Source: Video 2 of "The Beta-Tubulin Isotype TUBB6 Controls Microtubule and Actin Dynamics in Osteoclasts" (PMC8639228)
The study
The authors knocked out Tubb6 by CRISPR/Cas9 in mouse RAW264.7 cells, differentiated these into osteoclasts (giant multinucleated bone-resorbing cells) with RANKL, and compared their microtubules and actin with those of control osteoclasts.

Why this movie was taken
It is one of a pair, control (Video 1) and Tubb6 knockout (Video 2). By file number this is the knockout; no genotype is printed in the frames. The living osteoclast expresses EB1-GFP, which binds the growing plus ends of microtubules and appears there as short comets. It was imaged at 37°C by spinning disk confocal with a 100x objective, one image per second for 2 min. The display is a single panel in inverted grey, so GFP signal is dark. Blue lines are comet tracks drawn by u-track software, not a fluorescent marker. The clock is min:sec; the frame is 68 µm wide.

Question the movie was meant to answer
How do EB1-GFP comets move in an osteoclast lacking TUBB6, in speed, duration and distance?

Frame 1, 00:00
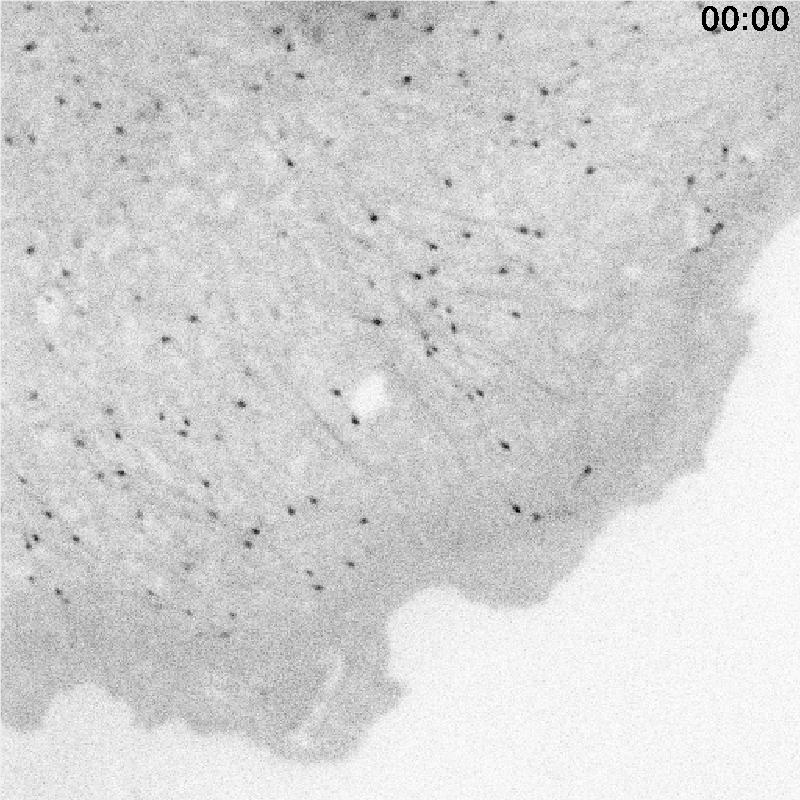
This is the edge of a living osteoclast, a giant cell formed by fusion of macrophage-like precursors. Its microtubules grow by adding αβ-tubulin dimers at their plus ends, where EB1 recognises the freshly added, not yet fully hydrolysed lattice and falls off as that lattice matures. Each EB1-GFP comet therefore marks a microtubule that is growing, while pausing or shrinking ends go unseen. In osteoclasts, microtubules are known to help organise podosomes, the actin adhesions that form the peripheral belt and the bone-sealing zone. β-Tubulin isotypes can alter lattice dynamics, so the experiment asks how growth proceeds without TUBB6.

At time zero many microtubules are growing at once: dozens of compact comets, most under about 1 µm long, are scattered through the cytoplasm. Faint lines, several running toward the edge, are probably microtubule shafts weakly bound by EB1-GFP above the diffuse cytosolic pool. Few comets lie in the outermost 4–8 µm of the lobed margin, so few ends are growing there at this instant; actin, being unlabelled, cannot be tied to that zone. The small pale spots are probably vacuoles excluding GFP. One frame gives no speed, duration or distance, no tracks are drawn yet, and the genotype rests on file number.

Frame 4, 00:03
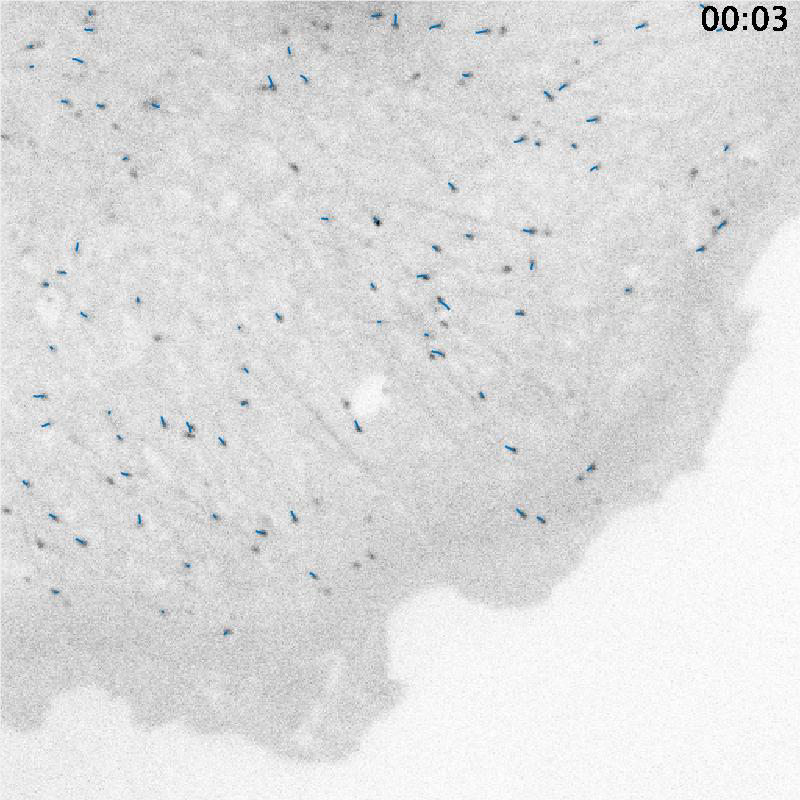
The osteoclast is extending its microtubules by steady plus-end addition, with most measurable ends advancing smoothly rather than jumping. Comets near the lower margin covered about 0.5–1 µm in 3 s, roughly 0.2–0.3 µm/s by eye. That is within the usual range for EB1 in mammalian cells, so growth plainly continues; whether TUBB6 loss alters its rate needs the control. Several of these ends head toward the margin, but elsewhere directions are mixed. The edge itself did not visibly move.

Growing ends are also turning over. The EB1 comet just above the large pale vacuole is lost by 00:03, so that end probably paused or began shrinking, though it could have left the focal plane. Near the right-hand margin, a new comet appears behind an advancing one, along the faint line seen at 00:00. This supports reading that line as a microtubule and suggests a second end following the same path. The tracks are only 3 s old and cannot yet give duration or total distance.

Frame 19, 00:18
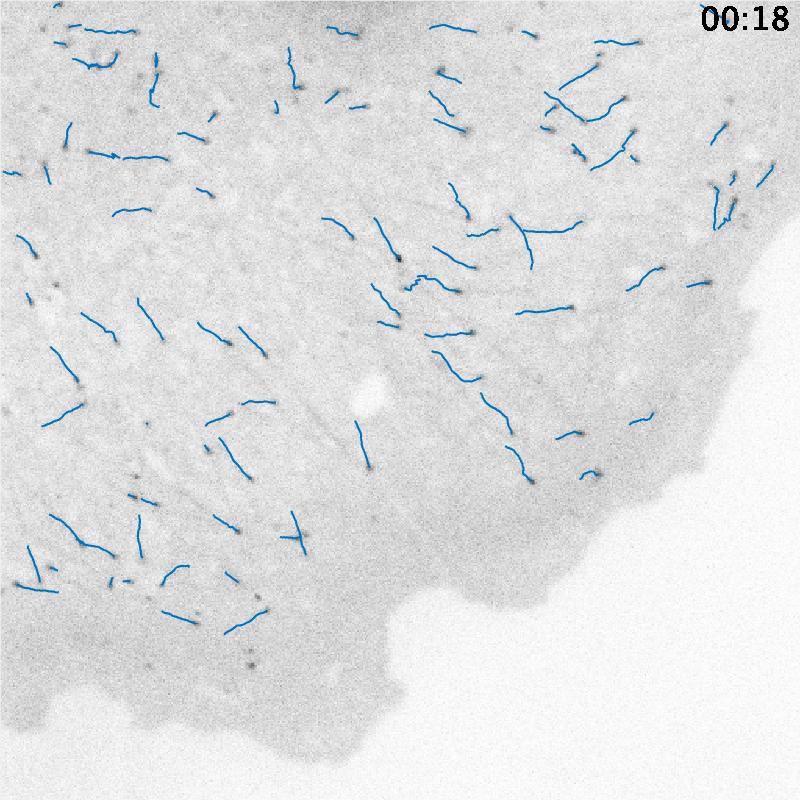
Single growth episodes now prove long-lived: many ends visible near the start are still adding tubulin at 00:18, including the bright EB1 comet above the vacuole. Several have travelled about 4–5 µm, averaging roughly 0.2–0.3 µm/s, which supports the earlier estimate. Their gently curved paths probably reflect bending or guidance along existing microtubules.

Growth is biased toward the margin but not uniform. Right of centre, one end grows inward across the track of another growing outward, so that fork is a crossing rather than a branch. Close to the right margin, several comets crowd one spot and then fan apart. Overlapping ends or renewed growth along a bundle could explain this, and jagged tracks there may partly be linking errors.

Other ends stopped: two comets near the lower-right margin vanished, and their tracks were removed. The tracks on view therefore favour survivors, and those still running give only minimum durations. The cell edge stayed put, so this turnover proceeds without visible protrusion.

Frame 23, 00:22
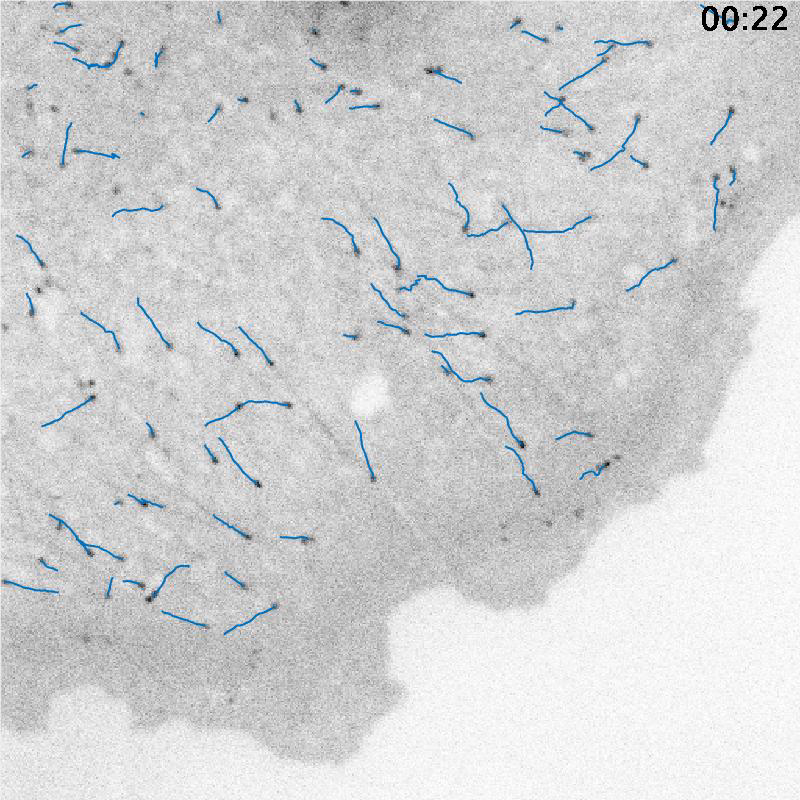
The microtubule array keeps renewing itself: some ends start growing as others stop. Persistent EB1 comets advanced about 0.7–1 µm in 4 s, roughly 0.17–0.25 µm/s, so the pace of elongation has not visibly changed.

Beside the lower-right margin, several untracked comets appear within seconds, some only 3–5 µm from the edge. One lies where a growing end had been lost about 12 s earlier, some 4 µm inside the edge, and another where a faint spot had already flashed at 00:05–00:08. These are therefore probably paused or shrinking ends resuming growth, though ends entering the focal plane could look the same. The whole image also darkens, so comet intensity cannot be read as increased EB1 binding. Meanwhile, tracks close to the right margin and above the large vacuole disappear, probably as those ends pause or shrink.

To the left of the vacuole, one end has grown up to the starting point of another's track. That could be a shared path or a crossing, which the next seconds must separate. The cell edge stays put.

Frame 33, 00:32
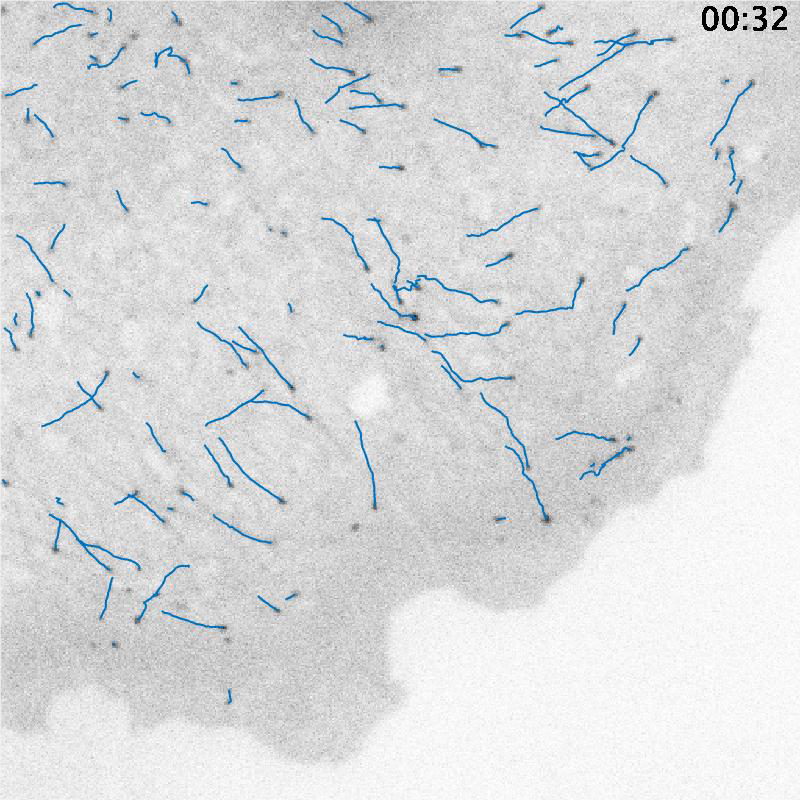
Growth near the margin looks brief, while many ends deeper in the cytoplasm keep adding tubulin. At the lower-right margin, EB1 comets appear, vanish and reappear near one spot within seconds without clear advance. This qualifies the previous note: if paused ends resumed growth there, few sustained it. Repeated short growth bouts at a boundary are plausible, as is movement through the focal plane. The overall image pales again, so comet darkness remains a poor measure of binding.

Persistent ends gained mostly 1.7–2.5 µm in 10 s, about 0.17–0.25 µm/s, and several tracks now span 6–8 µm. One near the right margin gained only about 1.5 µm, so speeds vary between ends.

Inside the lower-right margin, a trailing end has joined the route of the one ahead, supporting guidance along a shared path. By contrast, the pair left of the vacuole diverged, so that encounter was a crossing rather than a shared path. The cell edge remains still.

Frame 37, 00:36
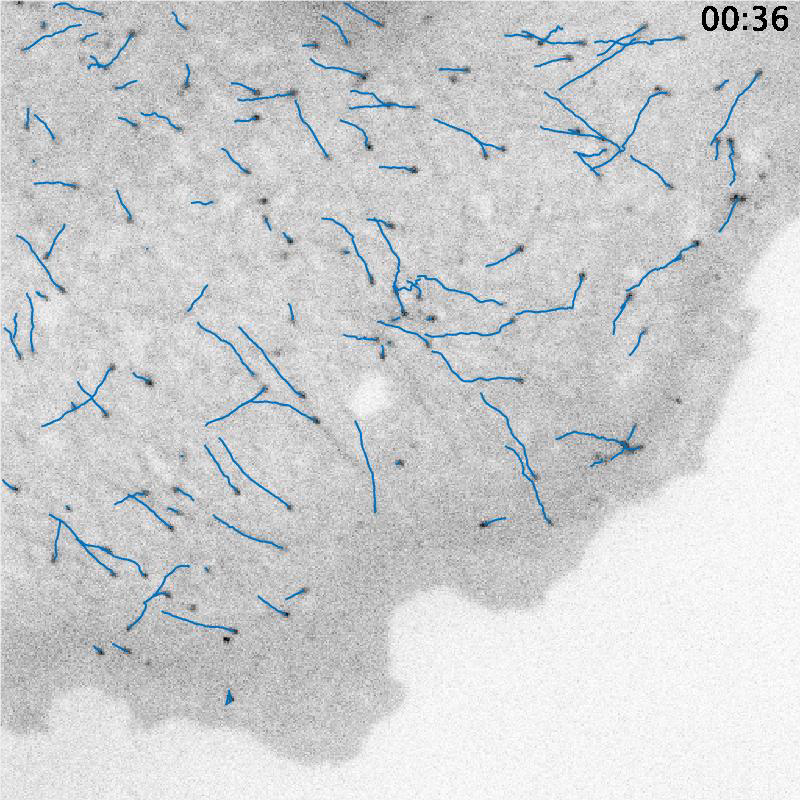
Microtubules in the margin are now passing from growth to pause. At the lower-right margin, the leading end on the shared path gained only about 0.4 µm in 4 s, roughly 0.1 µm/s, and its EB1 comet faded while others in the same frame darkened. Slower tubulin addition shortens the EB1-binding cap, so this end is probably pausing about 4 µm short of the edge. Its follower still advanced about 1 µm, so the slowdown is local to the leading tip. An earlier end was lost at the same place near 00:08, which gives a local obstacle some weight over this tip's own lattice state. Nearby, another end grew over 1 µm roughly parallel to the edge, so growth near the margin is not always brief, which qualifies my last note.

Deeper in, the end below the large vacuole lost its comet after about 7 µm, and a long track right of centre also vanished. Most surviving ends keep about 0.15–0.25 µm/s. Near the right margin, several new comets appear, so renewal continues behind a still edge.

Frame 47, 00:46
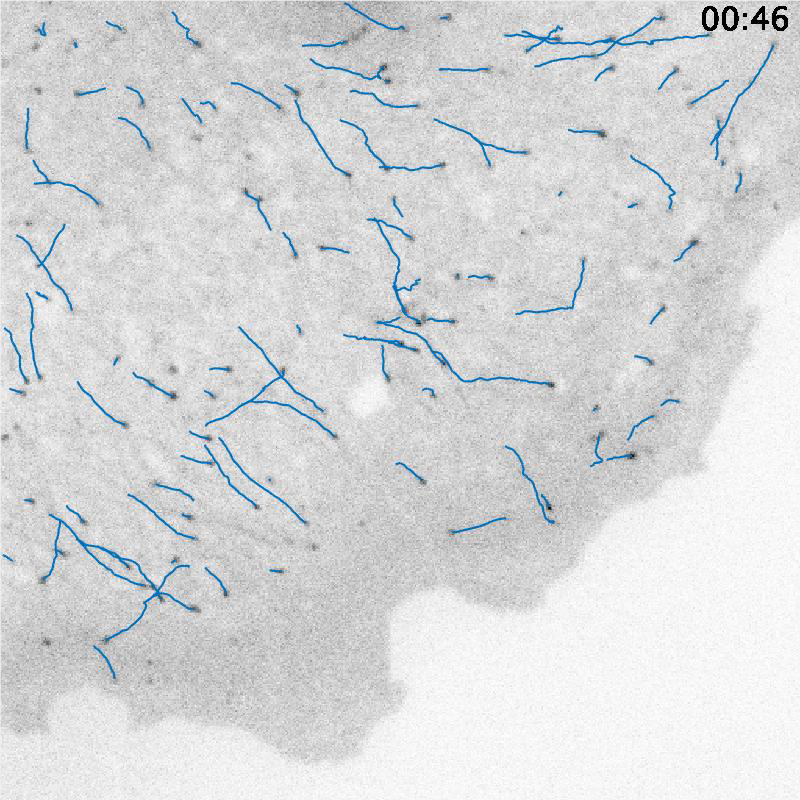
Near the lower-left margin, the osteoclast is exchanging growing ends while growth continues deeper in. Several tracked EB1 comets there vanish at different times, one only after its advance had visibly slowed, so those ends probably paused or began shrinking. Others keep advancing, and the belt within about 9 µm of that edge still holds around five or six comets, so turnover brings no clear net loss. A spot close to this edge jittered in place before its track was removed, so it was not a steadily growing end.

On the lower-right shared path, the leader has stayed almost still since 00:36. The follower's track ended at 00:40, but a comet reappeared just ahead on the same line at about 00:43 and has closed to roughly 1.3 µm from the leader. The follower therefore probably faded briefly and grew on. The neighbour running parallel to the edge has extended to nearly 5 µm.

Left of the vacuole, an end grows across an outward track, supporting a crossing. Most survivors gained 1.6–2.5 µm in 10 s, behind a stationary edge.

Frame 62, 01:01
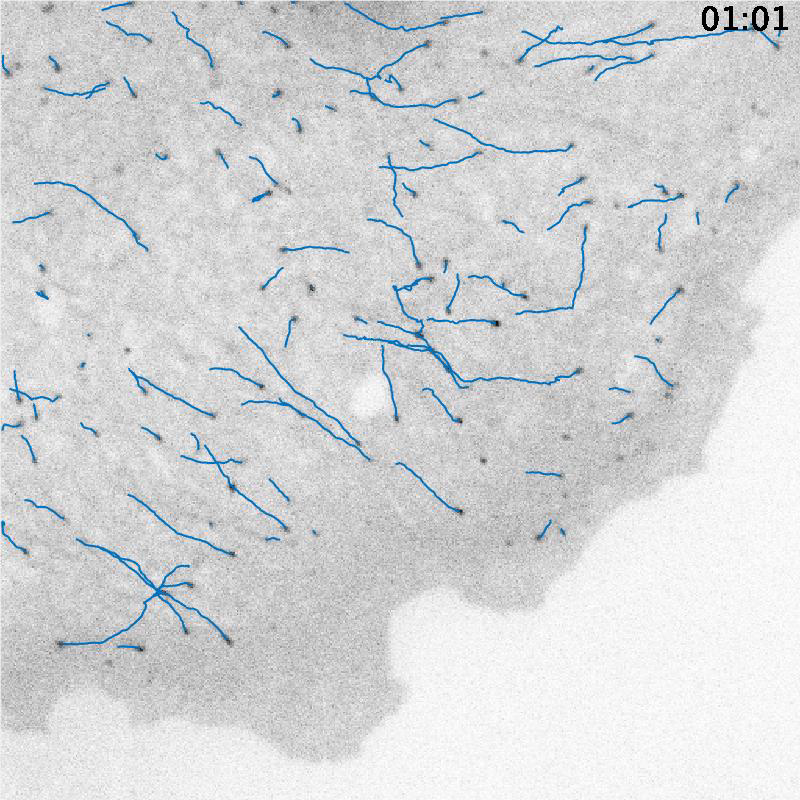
The osteoclast is sustaining microtubule growth toward the lower-left margin through one crowded crossroads. Tracks along a shared route converge there and fan out, and three EB1 comets beyond it advanced about 3.5–4 µm in 15 s, around 0.25 µm/s. The arm now growing leftmost had a track that entered from the opposite side, where two ends met near 00:24, so at least part of this fan is routes crossing rather than ends leaving one bundle. Regrowth at a fixed site remains possible for other arms, and u-track may have exchanged ends at the crowded spot.

The leftmost end has curved to run along the margin about 5 µm inside it, and a new comet nearby grows roughly parallel to it. Microtubules or cortical actin, perhaps podosomes, may deflect them, but neither is labelled.

At the lower-right margin, the follower on the shared path came within about 1 µm of the stalled leader before both were lost, which favours an obstacle local to that spot. A short new track now leads away from it along the edge. Deeper ends mostly keep pace. The edge remains still.

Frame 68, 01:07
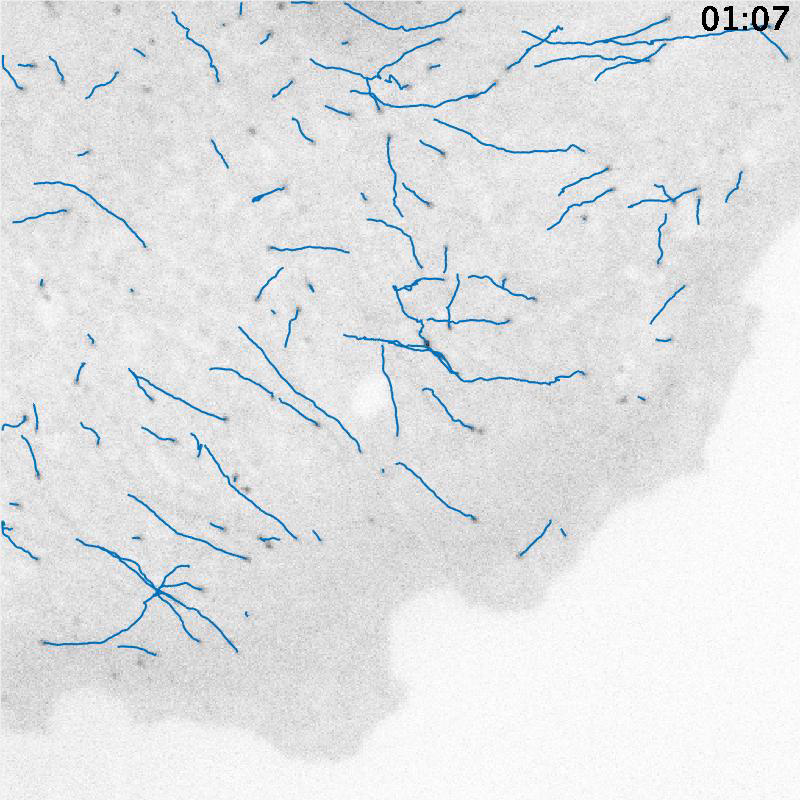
The array keeps turning over at an unchanged overall pace. Most surviving EB1 comets gained 0.9–1.5 µm in 6 s, about 0.15–0.25 µm/s, and the spread between ends is no wider than before. Two neighbouring ends right of centre were faster, growing outward side by side at roughly 0.35–0.4 µm/s. At that pace for both, a shared local cause such as a common track is plausible. The long-running end just right of the large vacuole still gained about 1.3 µm, roughly 0.2 µm/s, although its comet is fading. One long track below the vacuole ended, while its follower continues along part of the same route.

At the lower-right margin several short tracks vanish, yet one end adds about 2.2 µm roughly parallel to the edge, so growth there is again sustained. The lower-left end likewise keeps skirting the edge at about 0.24 µm/s, supporting deflection along the cortex. Near the top, two ends now approach head-on, indicating antiparallel microtubules. The image pales at 01:07, so faint comets are not proof of pausing.

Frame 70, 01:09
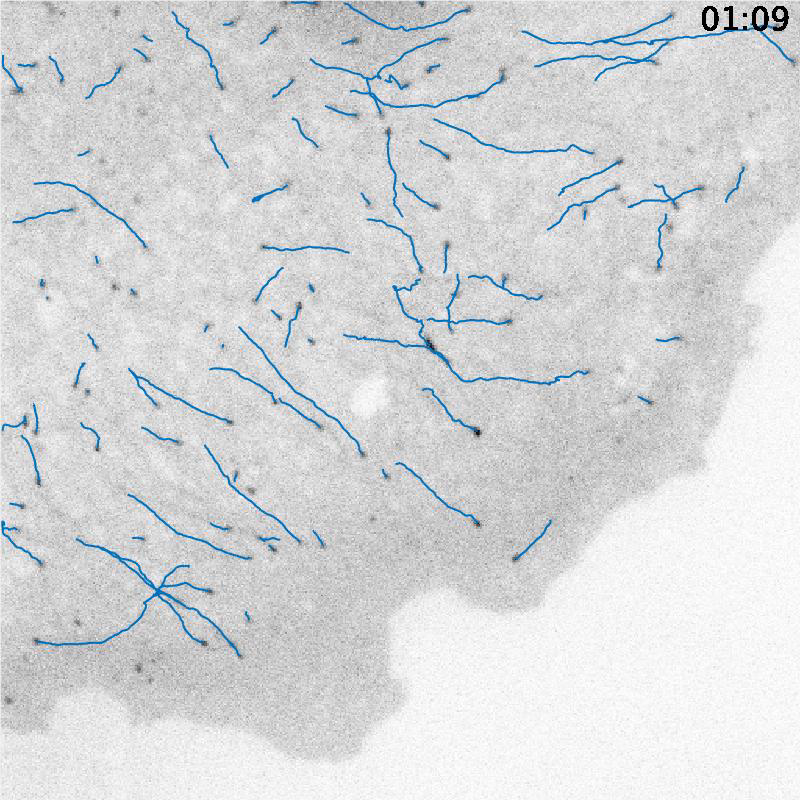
Microtubule ends on converging routes are now meeting. Below and right of the large vacuole, an advancing outward end met a slower EB1 comet coming the other way, which had covered about 1 µm toward it over the previous 6 s at roughly 0.15 µm/s. The two now form one spot that darkened more than its neighbours, as overlapping comets would. Both were moving until they overlapped, so this is an encounter between two growing ends; whether either will stop is not yet clear.

Near the top, the head-on ends have met and one track is gone. The survivor's advance of about 1.2 µm in 2 s is suspiciously large, so u-track may have switched comets and neither end need have stopped.

The track just right of the vacuole has ended. Its tip was still advancing at about 0.2 µm/s as the comet faded, so it shows no slow pause first. The side-by-side pair now differs, which weakens the shared-cause idea, though 2 s is short. Ends skirting the edge keep growing. The whole image darkens, so extra visible spots do not prove new growth.

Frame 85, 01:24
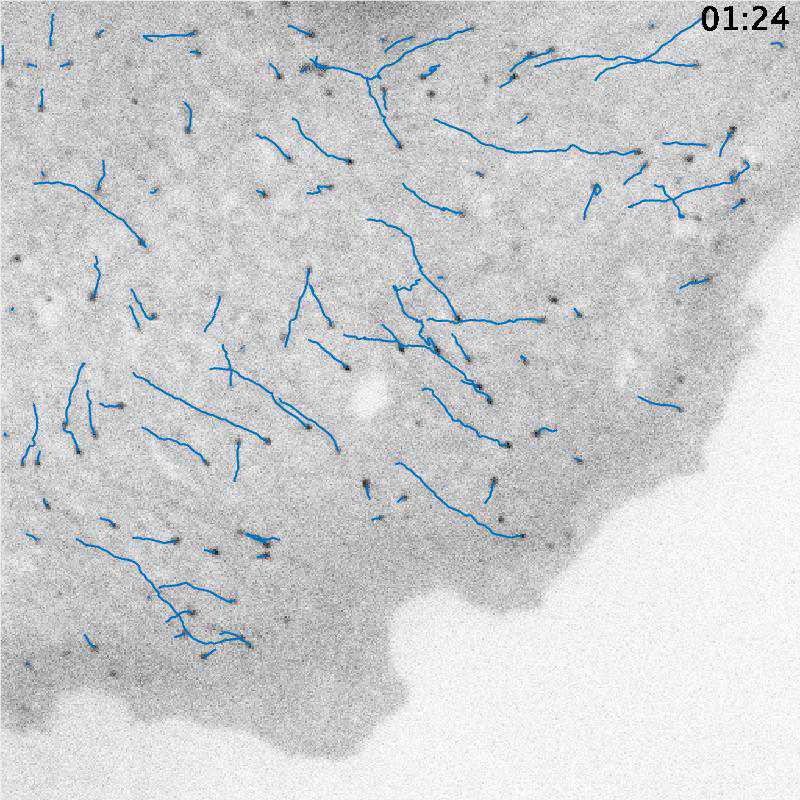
The osteoclast lets opposing microtubules grow past each other while more ends reach its lower-left margin. The overlapped comets right of the vacuole separated within about 3 s. The outward end gained about 2.9 µm in 15 s, while the slower one continued along its own line and faded. The head-on ends near the top also parted by about 01:14, one going inward and one outward, so neither meeting stopped growth for long.

Within about 9 µm of the lower-left edge, roughly 9–10 comets are present at a time since 01:00, against 4–6 before, while the whole-field number is steady. Growth there has risen locally.

Between the vacuole and the lower-right edge, at least two EB1 comets head away from the edge at about 0.2 µm/s. One grew inward near this margin at 00:22–00:48, so inward growth is not new; these may be looping microtubules or ones nucleated away from the main centres. Several comets follow one another outward along one line nearby, suggesting a shared route.

One upper track now spans about 18 µm. The cell edge stays still.

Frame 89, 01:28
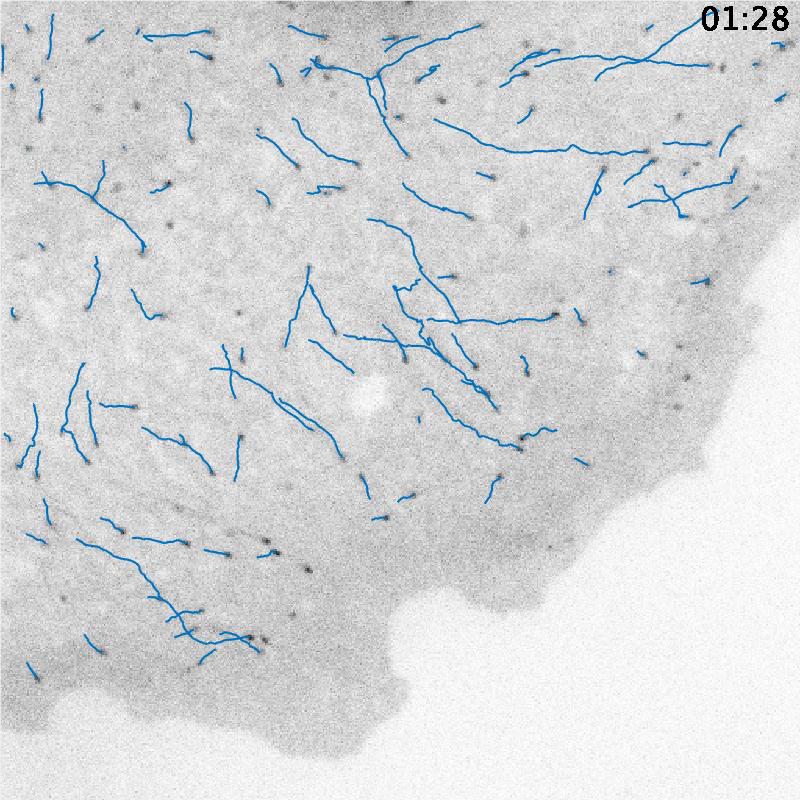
Several long growth episodes are ending together while the rest of the array keeps extending. Inside the lower-right margin, an end that had grown about 13 µm lost its EB1 comet and then its track. It still gained about 0.7 µm in its last 3 s, so the comet faded from a moving tip, more like a sudden switch to shrinkage or a loss of focus than a slow pause. It was lost about 4–5 µm short of the edge and about 2 µm from where the earlier shared-path leader stalled, which is compatible with a boundary there. That could be podosome actin, though none is labelled. Left of the vacuole, another track of similar length also ended, so stopping is not confined to the margin. The 18 µm upper end has slowed to about 0.15 µm/s.

Between the vacuole and the right margin, two opposing ends came within about 1 µm, both near 0.3 µm/s. Neither slowed, so opposing microtubules can approach closely without blocking growth. The image pales again, so faint comets alone do not prove pausing. The edge stays still.

